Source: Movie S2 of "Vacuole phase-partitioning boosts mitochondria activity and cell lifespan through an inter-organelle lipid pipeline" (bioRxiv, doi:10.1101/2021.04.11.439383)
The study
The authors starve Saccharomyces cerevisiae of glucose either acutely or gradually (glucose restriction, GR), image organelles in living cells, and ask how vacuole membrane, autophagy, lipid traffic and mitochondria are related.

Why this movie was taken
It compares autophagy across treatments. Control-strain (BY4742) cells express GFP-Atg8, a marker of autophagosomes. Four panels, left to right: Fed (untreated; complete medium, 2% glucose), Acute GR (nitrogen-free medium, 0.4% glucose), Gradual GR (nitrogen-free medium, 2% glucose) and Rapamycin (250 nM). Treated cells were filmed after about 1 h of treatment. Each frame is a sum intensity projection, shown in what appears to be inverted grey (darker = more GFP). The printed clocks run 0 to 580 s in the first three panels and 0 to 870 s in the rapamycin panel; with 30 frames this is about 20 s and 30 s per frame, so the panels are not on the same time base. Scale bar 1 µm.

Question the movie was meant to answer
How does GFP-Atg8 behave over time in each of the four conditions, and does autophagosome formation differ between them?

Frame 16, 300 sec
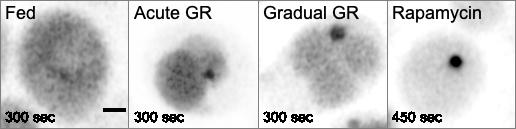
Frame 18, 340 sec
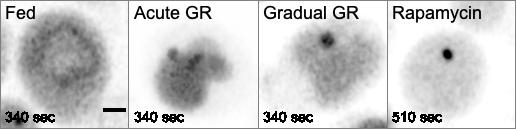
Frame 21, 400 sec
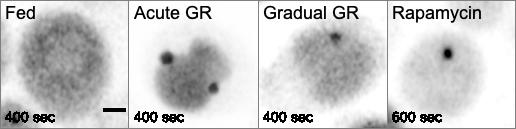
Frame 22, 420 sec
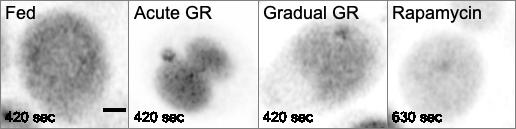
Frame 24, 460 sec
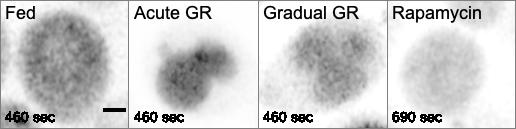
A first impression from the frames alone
A smooth cytoplasmic bulge comes first, then gains Atg8 abruptly, turns ring-like and fades. Frames: a smooth rounded body about as dense as the cytoplasm bulges into the pale region at 320 s. It grows and elongates through 380 s, becomes compact and dense at 400 s, is a broken pale ring at 420 s, and is almost gone by 440-460 s. Knowledge: in standard yeast autophagy, Atg8 marks a small site first and the enclosed volume grows afterwards. Here the volume appears before the strong Atg8 signal. Inference: it could be a pocket of cytoplasm pushed into the vacuole (microautophagy-like) that recruits Atg8 late, an autophagic body breaking down inside the vacuole, or a late-coated autophagosome. A tilted or overlapping cytoplasmic lobe is the ordinary alternative. At about half a micron, the ring is near the resolution limit.

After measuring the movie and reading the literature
An ordinary autophagosome forming on the vacuole surface
In the one starved yeast cell shown, the "cytoplasmic bulge" is most likely an ordinary autophagosome, already rich in Atg8, forming on the outside of a GFP-filled vacuole; the paper itself marks it as an autophagosome-formation event.

This is one event in one cell, and the movie has no vacuole marker, so the test that would settle the compartments cannot be run here. What can be measured points to an ordinary autophagosome.

The first reader took the dark lobed mass to be cytoplasm and the pale surround to be vacuole. The evidence favours the reverse. The mass is about 2.3 um wide within a pale halo of about 4-4.4 um, the expected size of a cell. Elsewhere in the paper, similar lobed, Atg8-tag-filled bodies are outlined by FYVE, with Atg8 structures on their outside, and the filled body lies well inside the drawn cell edge. The authors warn that GFP-Atg8 accumulates in the vacuole. The body therefore probably lies on the cytoplasmic side of the vacuole, where autophagosomes form.

The sequence is real. The body appears at 320 s, stands clear by 380 s, is darkest at 400 s, is a broken ring at 420 s and is nearly gone by 460 s. Two descriptions fail. "As dense as the cytoplasm" is an effect of projection: a body half a micron deep that matches a vacuole over two microns deep holds more GFP per unit depth, about 2-3 times before the peak and 4 times at it (assumes linear display). "Abrupt" gain also fails: with the rim baseline removed, the signal climbs 0.50, 0.62, 0.74, 0.78, 1.00 of peak over 80 s. The last step coincides with the largest cell shift of the interval.

Figure 3B shows this cell and marks this body with a blue arrowhead as an autophagosome-formation event. Figure 3C shows the same dense, mottled-ring, faded course and calls it fusion. The text gives a peak within 90 s, which this event meets.

Measurements against a fully typical event: no nucleation dot was resolved; both neighbours measured reached 0.86-0.89 of peak in one step, so the slow rise is 1 of 3; and it faded over several frames whereas the lower neighbour vanished in one step. A 9 px jump at the peak leaves an identity swap possible, although the old site emptied as the new one filled.

Seen: place, graded rise, ring and fade. Untested: membrane topology, fusion, and any cause of the slower rise. Microautophagy and a body decaying inside the vacuole are unlikely. S1 and S3 carry no Atg8. The finding is essentially in the source paper.

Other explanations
1. Two objects, with the bright 400 s spot a different autophagosome (about 12%; compatible with the main explanation). For: 9 px jump between frames 20 and 21. Against: the pale site is empty in frame 21 (30, baseline 43) and the new site was empty in frame 20 (85, baseline 95), as one moving body predicts (a swap is not excluded); the cell itself shifted 2.6 px; a neighbour moved about 9 px in one frame.
2. Last brightness step caused by cell movement (about 35%; compatible). For: largest cell shift at that step; a second spot darkens in frame 21; immediate reversion. Against: a complete sum projection should capture all depths, but the stack range is not stated.
3. Cytoplasm pushed into the vacuole (microautophagy), under 5%. Against: it lies on the pale side and is richer in GFP than either compartment. The paper does show lipid-droplet uptake at the vacuole, at 24-36 h and inward (Fig 5B), not this.
4. Autophagic body breaking down inside the vacuole, about 3%. Against: it protrudes beyond the dark mass and fades there; only an unlabelled lobe would rescue it.
5. Fold, bud or lobe of the GFP-filled vacuole, about 7%. For: smooth, similar grey at first. Against: too bright for its depth, then ring and fade.
6. Splice or display artefact, about 2%. Against: steady panel mean; same event printed in Fig 3B.

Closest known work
Nearest: the source preprint 10.1101/2021.04.11.439383 (opened): same cell, same event, marked as autophagosome formation. What is left as new is only that this one event was slow to brighten; its 80 s rise is still within the paper's stated 90 s.
PMC5509253 (opened, passages): Atg8 marks a vacuole-side site, then a cup-shaped isolation membrane expands. Same place and order; overexpressed cargo, not this time course.
PMC10607680 (opened, passages): GFP-Atg8 dots on the vacuolar membrane and GFP entering the vacuole with starvation, supporting the compartment assignment; nitrogen starvation, single slices.
PMC6899017 (abstract seen; opened, keywords gave no match): Vac8 tethers the assembly site to the vacuole.
PMC5562703 (abstract only): Atg4 releases Atg8 from membranes, a possible cause of the fade.
PMC8693860 (opened, no useful passage).

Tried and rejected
Searched frames 1-16 for a small dark site at the origin: none above vacuole speckle, though the same filter finds other autophagosomes (up to 87). 2D Gaussian fits were unreliable beside the vacuole. A spherical-vacuole model predicted zero signal at the rim and overstated enrichment; replaced by same-position baselines. The baseline method was checked on two neighbours and finds both. Brightest-spot curves for the other panels: rapamycin gives a clear slow rise, over about 4-5 frames of 30 s; gradual GR has a noise floor about 0.3 of peak, too high to judge a pale stage. No splice or gross rescaling found. S1 and S3 carry no Atg8.

